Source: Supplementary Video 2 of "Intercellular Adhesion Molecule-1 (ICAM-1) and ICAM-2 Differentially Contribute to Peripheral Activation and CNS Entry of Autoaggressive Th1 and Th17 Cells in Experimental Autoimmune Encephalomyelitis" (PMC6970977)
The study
The authors test what the adhesion molecules ICAM-1 and ICAM-2 do in the activation of myelin-specific CD4+ T cells and in their entry into the central nervous system, in a mouse model of multiple sclerosis.

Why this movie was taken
It compares two kinds of dendritic cells (DCs) side by side in the popliteal lymph node of a living, anaesthetised wild-type C57BL/6J mouse. Bone marrow-derived DCs, matured with LPS and loaded with 100 µg/ml MOG 35-55 peptide, were injected 1:1 into the hindfoot 18 h before T cell transfer: wild-type DCs (blue/cyan dye) and DCs lacking both ICAM-1 and ICAM-2 (red/orange dye). Naïve 2D2 CD4+ T cells, whose receptor recognises this peptide, express GFP (green) and were injected intravenously just before imaging. Blue and red lines are tracks of wild-type and knockout DCs. Single panel, two-photon microscopy, volume-rendered z-stacks (11-16 planes, 4 µm apart) every 20 s; the printed clock runs from 00:00:00 to 00:20:00, taken as 20 min. Scale bar 22 µm.

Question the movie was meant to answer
How do DCs with and without ICAM-1 and ICAM-2 move and contact T cells in the lymph node, and do they differ?

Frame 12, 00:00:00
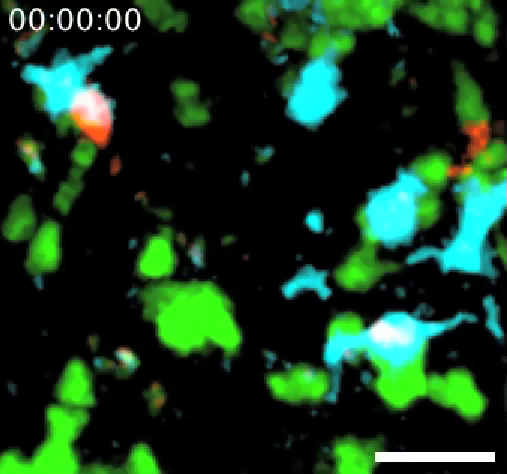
Dendritic cells (DCs) that carried MOG peptide from the foot into the popliteal node are now placed to present it to freshly arrived 2D2 T cells. Naïve T cells normally enter through high endothelial venules, crawl through the paracortex and scan DC surfaces. When a receptor recognises peptide on MHC class II, the T cell slows, and its integrin LFA-1 can bind ICAM-1 or ICAM-2 on the DC to steady the contact. The experiment tests whether DCs lacking both ligands move differently or hold T cells less well, with wild-type DCs as neighbours in the same tissue.

Many T cells have already reached the parenchyma, and several touch DCs. One rounded wild-type DC has T cells on several sides, while another, below it, stretches long dendrites, one curving along a T cell, and overlies a second T cell body. Some T cells are elongated, a shape typical of crawling, while others form masses too large to be single cells. Knockout DC signal is sparse: one cell abuts a wild-type DC, and a smaller fragment lies beside T cells. Where both dyes coincide, cells may be stacked in depth or one may have taken up the other's material. A single frame cannot distinguish passing contacts from stable ones.

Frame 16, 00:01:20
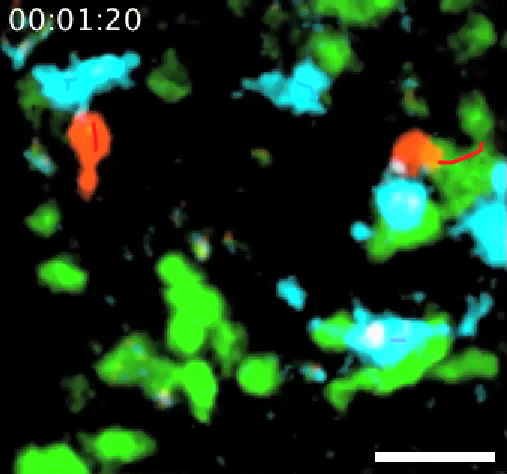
The DCs are probing their surroundings, and in this short interval the two knockout cells shift farther than the tracked wild-type ones. Wild-type bodies move only about 3 µm while their dendrites extend and withdraw, probably through actin remodelling that renews the surface offered to T cells. One knockout DC covers roughly 10 µm, passing T cells to abut the rounded wild-type DC. It becomes compact, so the earlier "fragment" was probably part of a whole cell. The other slides partly away from its wild-type neighbour and extends a process; most of their dye overlap disappears, favouring stacking over uptake.

T cells stay against the two lower wild-type DCs for the full 80 s. Beneath the dendritic one, T cells stretch along its underside as its long dendrites shorten, suggesting active scanning or early adhesion. Elsewhere, large T cell masses change shape and partly separate, consistent with several motile cells. Two knockout DCs cannot establish that losing ICAM-1 and ICAM-2 causes faster movement.

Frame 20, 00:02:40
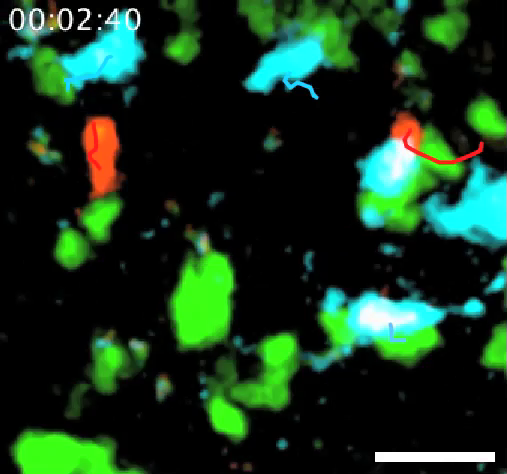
T cells are now sorting into those that stay on a DC and those that move on. Under the dendritic wild-type DC, one T cell crawls off downward within about 20 s and another separates to the side about 40 s later, while a third rounds up against the DC body and one more stays at its end. Rounding beside a retained contact fits adhesion strengthening after antigen recognition, though arrest has not been shown. The rounded wild-type DC also keeps T cells beneath it.

A T cell crawls up to the trailing process of one knockout DC and remains touching its tip for the last 20–40 s, so loss of both ICAMs does not prevent initial contact; its durability is untested.

The earlier speed difference weakens. The upper wild-type DC shifts roughly 8–9 µm, parting from this slow knockout neighbour. The other knockout DC brakes and turns against the rounded wild-type DC, probably overlapping it in depth.

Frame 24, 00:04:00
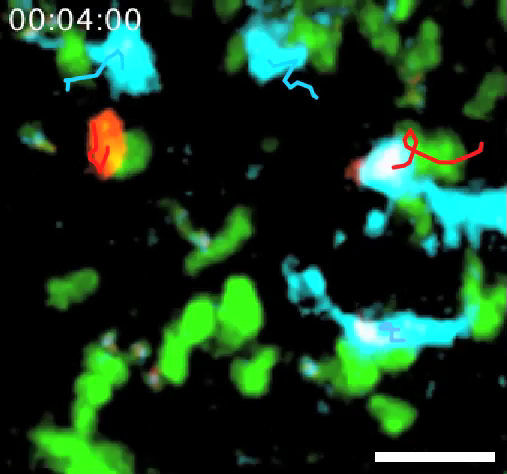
The knockout DC's T cell contact has proved more than a brief touch: the T cell stays attached through this interval, then slides from the tip of the shortening process onto the DC's flank. Binding for at least 80 s more without ICAM-1 or ICAM-2 suggests that other adhesion, perhaps with peptide-MHC recognition, can hold it, though its movement along the surface also fits scanning.

Wild-type contacts turn over too. Most T cells leave the underside of the rounded DC. The dendritic DC keeps T cells against its body throughout, with two still lying beneath it at 03:20; others join from below at about 03:40, and one of these separates again. This DC also grows a long, forked dendrite, sampling new space, while its opposite arm meets another T cell.

The second knockout DC crosses the rounded DC in projection and emerges on its far side, supporting depth overlap. Meanwhile the large T cell mass resolves into at least three cells that disperse, so it was a transient gathering, not a stable cluster.

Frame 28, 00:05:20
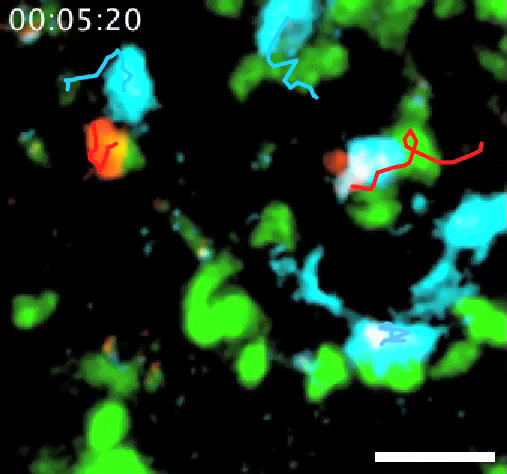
The dendritic wild-type DC is holding T cells at its body while using its dendrite for brief sampling. T cell signal stays pressed beneath it, as it has since the first frame, now over five minutes although individual partners have changed, while the body broadens over it. This fits a consolidating contact, although a neighbouring T cell peels away. Its long dendrite arches to a T cell pair by 04:40, then pulls back and branches, so that touch lasts tens of seconds at most. The opposite arm retracts from its T cell, and another wild-type DC extends a ragged process toward the vacated side, probably by actin-driven protrusion.

The knockout DC's T cell remains on its flank, giving roughly three minutes of contact without ICAM-1 or ICAM-2. This strengthens the case that other interactions can sustain binding, but one pair cannot show equal stability.

The second knockout DC advances about 8 µm while still overlapping the rounded wild-type DC, beneath which a T cell now settles. Two T cells from the dispersed mass press together again, suggesting repeated encounters in crowded tissue.

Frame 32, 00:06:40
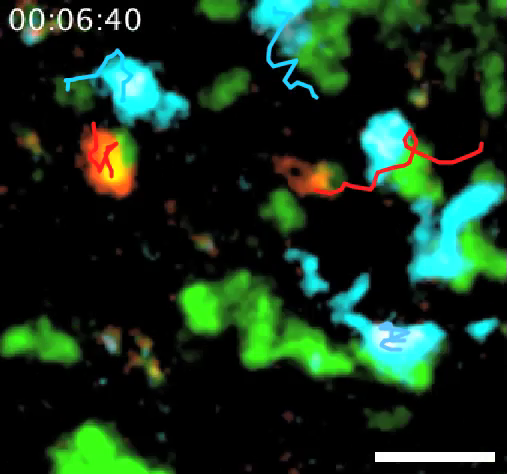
Wild-type DCs are reshaping their arms while T cells keep exchanging at their surfaces. The DC that sent out a ragged process replaces it within about 20 s with a thick, bent arm; T cells gather along its outer side and stay through 06:40, fitting contact made as the arm remodels, probably by actin-driven growth. The dendritic DC still holds T cell material beneath it, about three minutes after the 03:40 arrival, yet one T cell stretches away at 06:00 and is free by 06:20, so neighbours on one DC behave differently. Its long dendrite thins and thickens again near the body.

The slow knockout DC keeps its T cell for over four minutes, though the T cell shifts around its flank, so it is attached but perhaps not arrested. The other knockout DC moves about 7 µm, clears the rounded wild-type DC and loses the dye overlap, confirming stacking. T cell signal now overlies its trailing end, possibly a new contact or another depth overlap.

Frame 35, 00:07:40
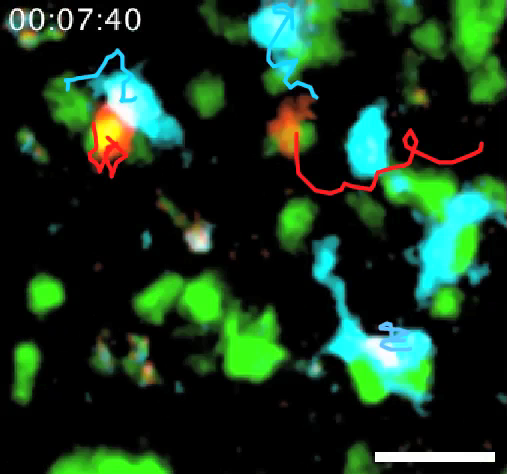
T cells are now gathering in the folds of one wild-type DC, while both knockout DCs carry T cell contacts as they move. The wild-type DC's bent arm closes into a cup around a T cell by 07:00, and at 07:40 the T cell is still set into its edge, so the DC is probably enlarging the contact, though depth overlap could exaggerate this. T cell signal under the rounded wild-type DC stretches until its front meets this same DC, while its rear still lies close to the rounded one. This could be one T cell bridging two neighbouring DCs or two T cells end to end.

The dendritic DC keeps two T cell lobes beneath it, about four minutes after the 03:40 arrival, while its forked dendrite consolidates into one slender, knobbed process.

The faster knockout DC turns and moves roughly 11 µm with T cell signal still at its flank, favouring real attachment over chance overlap. The slower one shifts back against its wild-type neighbour, its T cell apparently retained beyond five minutes, while a second, fainter T cell appears at its other side. Lasting contact therefore still appears possible without either ICAM, although the T cells shift position around these DCs.

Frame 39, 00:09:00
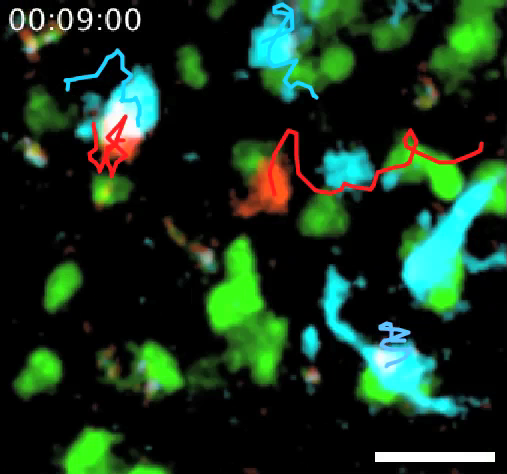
The slow knockout DC now loses its T cells one after another, while the faster one keeps its partner. At 08:00 a faint T cell stretches away from the slow DC and another separates below it by 08:40. The long-held T cell is still bright on the opposite flank at 08:40 but is not clearly seen at 09:00, as the DC moves back over its wild-type neighbour. That contact therefore lasted at least six minutes and may have ended then, though dense dye overlap could hide the T cell. Some knockout dye overlies the T cell that separated below, perhaps membrane transfer or depth overlap.

The faster knockout DC reaches a process to a second T cell at 08:20, but the touch is lost by 08:40 and that T cell reaches the rounded wild-type DC. The first T cell stays at its rear, over two minutes after 06:40, while the DC travels about 12 µm.

Wild-type DCs remodel without emptying. The cup opens into a club, weakening the idea of a tightening pocket, yet T cells remain along its edge. The dendritic DC keeps T cells beneath it beyond five minutes while extending an opposite arm. Turnover on knockouts alone is still too sparse to attribute to missing ICAMs.

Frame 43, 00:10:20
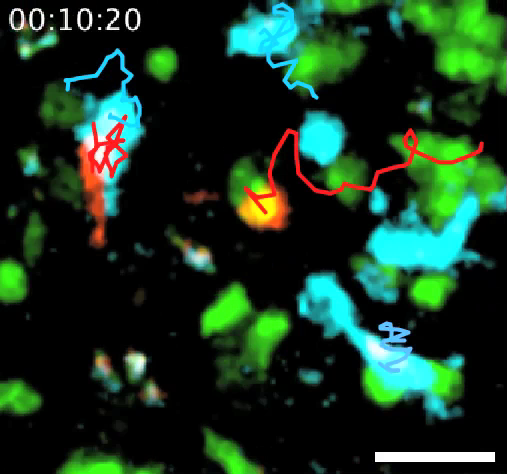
The faster knockout DC now gains a second T cell as it slows and rounds up. A T cell peels from the central group, stretches toward the DC and touches it by 09:40, then shortens against it. By 10:20 their signals coincide, probably because they are stacked in depth. The first T cell remains on the opposite side, over three and a half minutes after 06:40, so this DC still recruits and holds partners without either ICAM. Its net shift is only about 4 µm; engagement may be slowing it, but this could be coincidence.

The slow knockout DC extends a long process alongside a matching wild-type extension. T cell signal touches it again at 09:20, so the contact loss I reported was at most brief or involved exchange.

The dendritic wild-type DC keeps both T cells beyond six minutes while its branched dendrite collapses, then broadens into a curled end. The club-shaped DC swings out a broad arm, and a T cell beneath it separates by 10:20. Wild-type contacts therefore also vary in duration.

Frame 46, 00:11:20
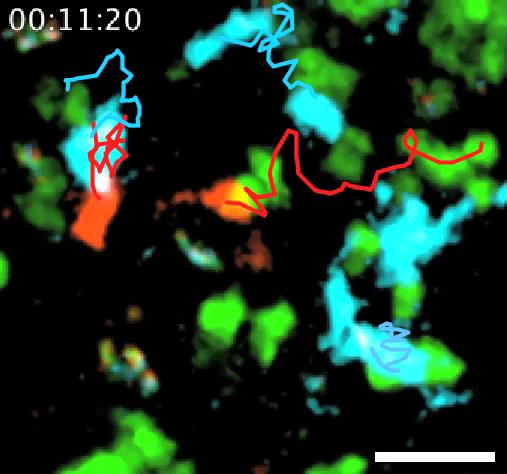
Two neighbouring wild-type DCs now bring their arms around the same T cells. The club-shaped DC becomes many-pointed while the dendritic DC swings its long arm upright. A T cell appears beside the former at 10:40, stretches against it by 11:00, then shortens in the gap, with a thin dendritic strand beside it. The T cell that separated at 10:20 is touched again and elongates between both DCs, so its detachment was brief. Such bridging could let one T cell sample two presenters. The dendritic DC's lower T cells persist beyond seven minutes.

The faster knockout DC protrudes forward and moves about 6 µm, ending the pause; T cell engagement therefore did not lastingly arrest it. T cell signal shifts to its rear and remains attached, although its two partners can no longer be told apart. The compact wild-type DC likewise moves about 5 µm with a T cell touching its trailing side, so trailing T cells are not special to knockouts. A dyed fragment is left behind the knockout, probably a severed or out-of-plane tail. The slow knockout DC shifts its bulk roughly 6 µm into its earlier process, showing that it too can relocate.

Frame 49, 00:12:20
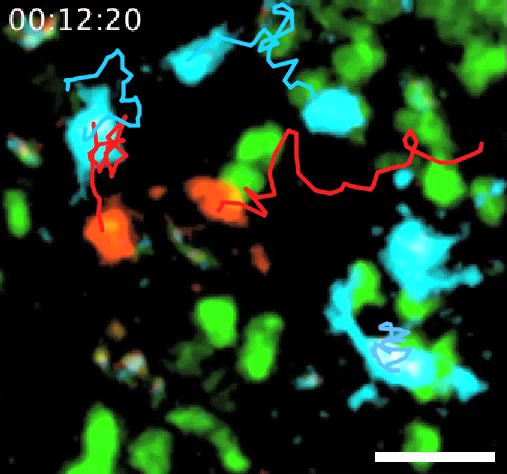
The two wild-type DCs that shared T cells are now dividing them up. The upper T cell stretches between them at 11:40, rounds up against both by 12:00, and by 12:20 stays on the dendritic DC's arm with a gap to the other DC. The lower one shortens beneath that second DC, which withdraws one arm and extends another. The shared contact was thus temporary for the upper cell, and competing adhesion may decide which DC keeps it. The dendritic DC still holds T cells along its body, beyond eight minutes.

The faster knockout DC's partners separate visibly: one T cell presses on its flank, while the other adheres to that T cell rather than clearly to the DC. The DC shifts only about 2 µm while briefly extending a long process.

The slow knockout DC leaves its wild-type neighbour, moving about 6 µm, similar to an elongated wild-type DC's 7 µm. A T cell also crawls off the compact wild-type DC. Motility and turnover thus still overlap between genotypes.

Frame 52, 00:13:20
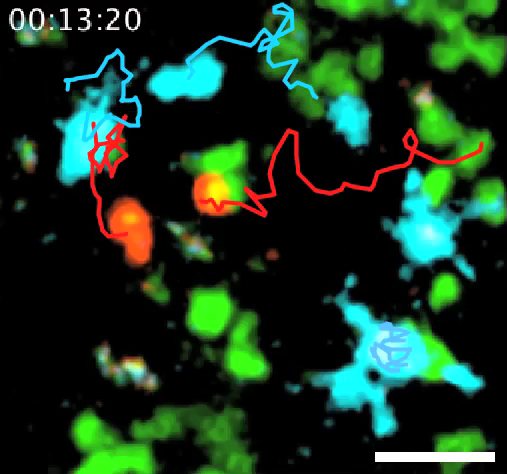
The dendritic wild-type DC is pulling its sampling surface back from one side and rebuilding it on another. The T cell it kept on its upright arm stretches along that arm by 12:40, thins toward the body by 13:00 and is no longer visible at 13:20, so it probably slid under the body or out of the volume. The arm shortens while a broad, forked protrusion grows from the opposite side. T cell signal persists on its flank, beyond nine minutes, but now covers less of it.

The neighbouring wild-type DC trades partners: it becomes star-shaped and shifts about 5–6 µm away from the T cell beneath it, leaving a gap by 13:20, while a new process reaches another T cell above.

The faster knockout DC rounds up and barely moves. T cell signal increasingly overlaps its body, fitting a T cell crawling over it, with the second still pressed alongside. Prolonged engagement without either ICAM thus continues. The slow knockout DC elongates and travels about 4 µm without a clear T cell partner, so here a wild-type DC outpaces both knockouts.

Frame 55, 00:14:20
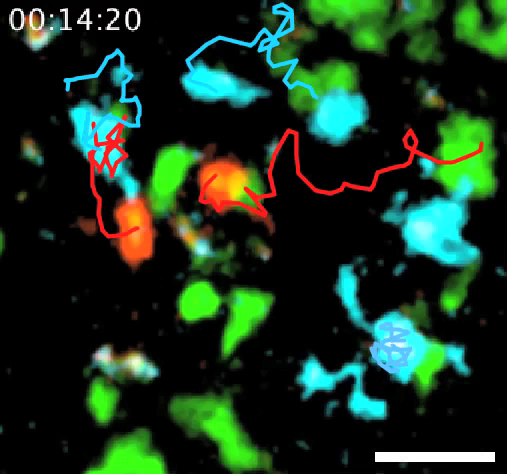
A T cell is now leaving one knockout DC for the other, while a second stays behind. The upper T cell on the faster knockout DC stretches sideways by 13:40, then crawls off with a thin tail trailing toward that DC. By 14:20 its front is against, or very near, the slow knockout DC, which fits serial scanning. The retained T cell still overlaps the faster DC's flank, so contacts on one DC without either ICAM have different fates.

The wild-type DC near the slow knockout grows a slender process about 7 µm long within 40 s and meets it, renewing DC–DC contact.

The dendritic wild-type DC keeps T cell signal on its flank, beyond ten minutes, as its broad protrusion thins into knobbed strands, probably by actin-driven retraction; their link to the body is no longer visible. On the star-shaped DC, T cells gather into a larger mass above, and the lower T cell stretches back toward its expanding edge, so that separation was probably brief.

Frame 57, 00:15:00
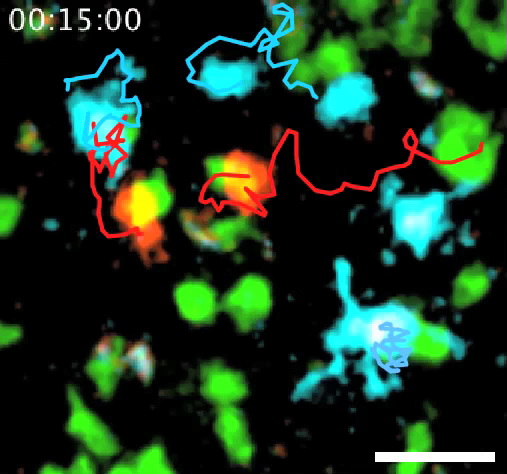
The T cell that left the faster knockout DC has now engaged the slow one, completing a transfer between two DCs that both lack ICAM-1 and ICAM-2. Its narrow front meets the slow DC's flank by 14:40, and by 15:00 the T cell has shortened and partly overlaps the DC body, fitting adhesion or crawling across its surface. Scanning and new attachment therefore continue without either ligand. On the faster knockout, the retained T cell's signal passes from one flank to the other as the DC shifts about 3–4 µm, so the pair stays together while sliding past each other.

The dendritic wild-type DC broadens toward its isolated strands, and their links reappear by 15:00; they were probably thin or out-of-plane arms, not severed ones. T cell signal remains beyond eleven minutes, with a dendrite now lying over it. The star-shaped DC instead retracts its lower arm, and the T cell below is separate by 14:40 and rounder by 15:00, so their renewed contact was brief.

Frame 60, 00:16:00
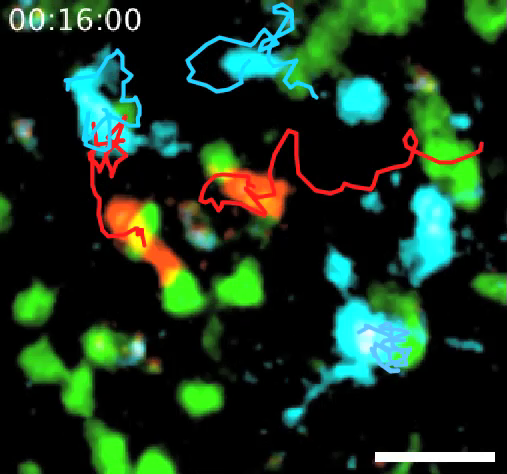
The slow knockout DC is recruiting a second T cell while keeping the one transferred to it. Its process thickens and grows about 5 µm, probably by actin-driven protrusion, meeting one of a pair of T cells by 15:40. By 16:00 that T cell has tapered toward the tip and their signals overlap, fitting new adhesion, while the first has flattened from a rounded shape along the DC's flank. Capture by a process therefore also works without either ICAM. The wild-type neighbour's slender process withdraws by 15:20, so the DC–DC contact was brief.

The faster knockout DC elongates and its bulk shifts only about 2 µm, away from its retained T cell, which stays attached at the trailing end with less overlap, perhaps beginning to disengage. From 15:20 a fainter T cell signal also lies along its underside, possibly a second, passing contact or one partly out of the volume.

The dendritic wild-type DC consolidates its lower arms into one slender, knobbed process. T cell signal persists beyond twelve minutes, with one T cell now rounded against its flank. The star-shaped DC retracts its arms and becomes a thick column, showing similarly rapid remodelling.

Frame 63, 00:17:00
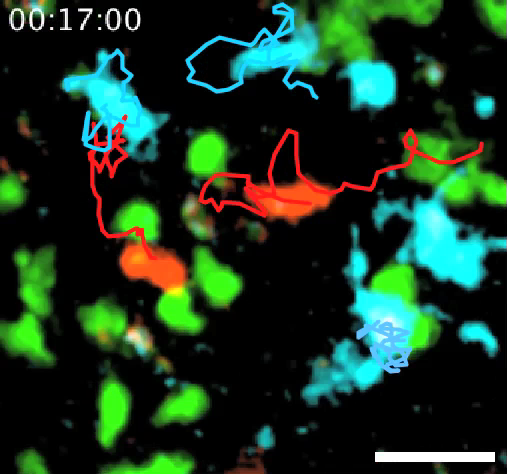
The two knockout DCs now diverge again: one sheds its long-held T cell while the other keeps both partners. The faster DC elongates and moves about 7 µm. Its T cell is already rounded at 16:20, linked mainly by thin strands of DC dye; at 16:40 fainter T cell signal bridges the gap to the DC's rear, and by 17:00 the T cell is clearly separate. The bridge may be a stretched tail or the second, faint T cell leaving too. The contact lasted minutes, so DC movement may simply have pulled apart weakening adhesion; the missing ICAMs could contribute, but one release cannot show it.

The slow knockout DC shifts its bulk into the process that captured the second T cell. That T cell stays at the tip and curves toward its neighbour, while the transferred one slides to the trailing edge and touches only there, after more than two minutes.

The dendritic wild-type DC still holds two T cells, beyond thirteen minutes, while its slender lower process shortens into a broad, ragged one. Its column-shaped neighbour spreads into several arms, probably by actin-driven protrusion, so its compact form was a brief phase of remodelling.

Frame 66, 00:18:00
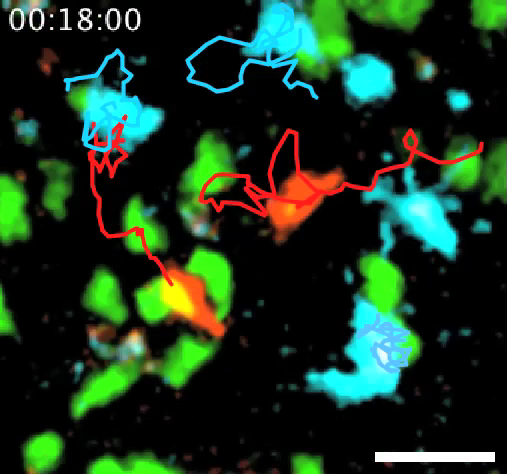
The slow knockout DC is exchanging T cell partners without becoming free of them. The transferred T cell keeps a narrow touch at 17:20, then parts by 17:40 after about three minutes, as the DC shifts roughly 6 µm toward the pair it had reached. The captured T cell increasingly overlaps the DC body, while its neighbour meets the opposite flank by 17:40. By 18:00 the DC has stretched out between them with a new process, so it can hold two T cells without either ICAM even as it releases another.

The faster knockout DC rounds up at 17:40 and elongates again without a visible partner, moving little. Having no T cell therefore does not by itself make it travel.

The dendritic wild-type DC withdraws its upper arm and rebuilds its lower strands into a thick foot, probably by actin remodelling. Both T cells persist beyond fourteen minutes, although the upper one now lies mainly at the DC's edge. The many-armed neighbour extends a slender process to or very near that T cell, possibly renewing shared sampling.

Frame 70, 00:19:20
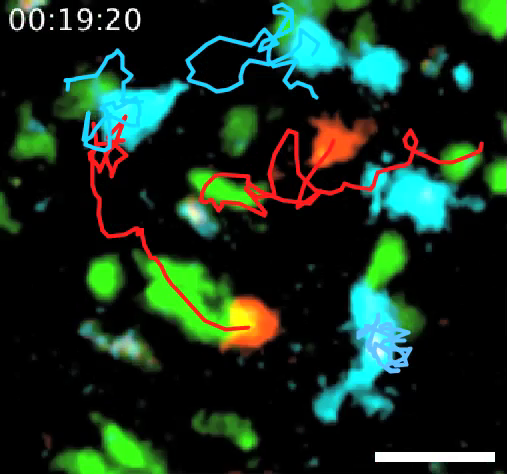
The slow knockout DC is pulling through a crowd of T cells, exchanging some partners while keeping others. A T cell below meets its underside by 18:20, as the captured T cell rounds up and its touch narrows. Another stays along the opposite flank until at least 18:40. The DC moves about 11 µm overall and rounds up, while a T cell from above joins those behind it. By 19:20 they form a continuous trailing mass whose front overlaps the DC; this is probably a crowd of several cells, with individual identities lost. T cell attachment without either ICAM thus still accompanies DC travel.

The partner-free knockout DC also moves, by about 11 µm, so its earlier pause was temporary.

The dendritic wild-type DC barely shifts as its foot splits into two arms. Its T cells stay beyond fifteen minutes, the upper one now only at its tip. The neighbour's slender process withdraws by 18:40, so any renewed sharing was brief. Both knockouts outpace the wild-type DCs here, but two cells cannot establish a genotype effect.

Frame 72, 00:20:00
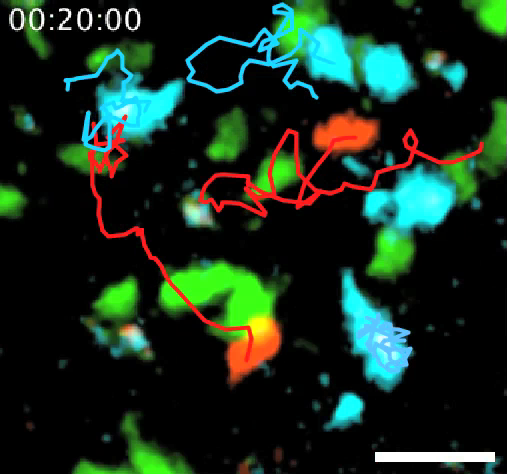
The dendritic wild-type DC loses its last clear T cell contacts as the movie ends. Its flank T cell is no longer visible by 19:40, having left or moved out of the volume. The upper one stays linked by a thin tail at 19:40, then separates and rests against the underside of the neighbouring wild-type DC by 20:00, fitting release and renewed scanning. T cell signal therefore touched this DC from the first frame until 19:40, though partners were exchanged, so contacts on an ICAM-bearing DC can be long without being permanent. Its forked lower arms also withdraw, leaving a separate-looking piece whose link may be thin or out of plane.

The slow knockout DC turns and moves about 5 µm with a tapered front, while the T cell crowd bends into a hook behind it and stays attached over a smaller area, suggesting that it is being pulled or following. The other knockout DC moves about 2–4 µm without a partner. Contact and release occur in both genotypes; these few cells cannot settle whether rates differ.

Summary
DCs matured with LPS and loaded with MOG peptide offer antigen in the lymph node, while 2D2 T cells crawl between them, touching, staying or leaving. Both partners moved. One dendritic wild-type DC stayed largely in place, extending and withdrawing arms within tens of seconds, with T cell signal at its surface from 00:00 to 19:40, although its partners were exchanged. Other T cells left within a minute. Two wild-type DCs contacted the same T cells around 11:00–12:00.

The faster knockout DC carried T cell contacts from about 06:40 until its last partner separated at 17:00. The slower one held a T cell for at least six minutes early on (02:20–08:40). It received a T cell from the other knockout DC at 14:40, captured another with a process by 16:00, and then travelled with a T cell crowd behind it (19:20–20:00). The system therefore combines local sampling, partner exchange and some prolonged contacts; activation itself was not visible.

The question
The movie answers this partly. DCs lacking both ICAMs migrate, contact T cells and keep some contacts for minutes (06:40, 11:20, 16:00, 20:00), so neither ligand on the DC is strictly required for these steps. Contacts form and break in both genotypes.

The two knockout DCs end roughly 24 and 51 µm from their starts, against about 13 µm or less for the three tracked wild-type DCs. However, the rounded wild-type DC, which has no printed track, ends about 25 µm away, and one tracked wild-type DC wanders 24 µm out before returning. Measured minute to minute, the two knockouts move at about 3.8 and 4.5 µm/min and these four wild-type DCs at 2.4–3.9, so any difference is small and rests on two cells. The longest T cell occupancy is on a wild-type DC, but T cell identity and depth are uncertain. In another T cell model, DCs lacking both ICAMs formed 46% fewer conjugates lasting 20 min at saturating peptide, yet unstable arrests and T cell proliferation did not need DC ICAMs [PMC6682365]. This 20-minute field fits the second part and cannot test the first.

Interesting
T cells trail moving DCs, at the rear of the faster knockout at 11:20 and 16:00, behind the slower one at 20:00, and also behind the rounded wild-type DC at 10:20–11:40. They may be towed, or may follow chemokines. The position is clear, the cause is not. Blocking chemokine receptors or MHC class II, with 3D tracking, could separate these ideas.

T cells pass between DCs: one moves between knockout DCs at 13:40–15:00, and another between wild-type DCs at 19:40–20:00. T cells can sum interrupted stimulation [PMC3084237], so a T cell might add up signals from several presenters. I am fairly sure of the transfers, but whether these contacts signalled is a guess. A calcium reporter in T cells would show whether each contact signals.

Small bodies carrying mixed signal linger near the same places from 00:00 to 20:00. They could be resident phagocytes holding DC debris, which could present peptide with intact ICAMs and blur the comparison. However, much of their signal also includes the T cell channel, which true overlaps of the two DC types mostly lack, so autofluorescent cells are at least as likely. Undyed controls, host phagocyte reporters and MHC class II-deficient hosts would test this.

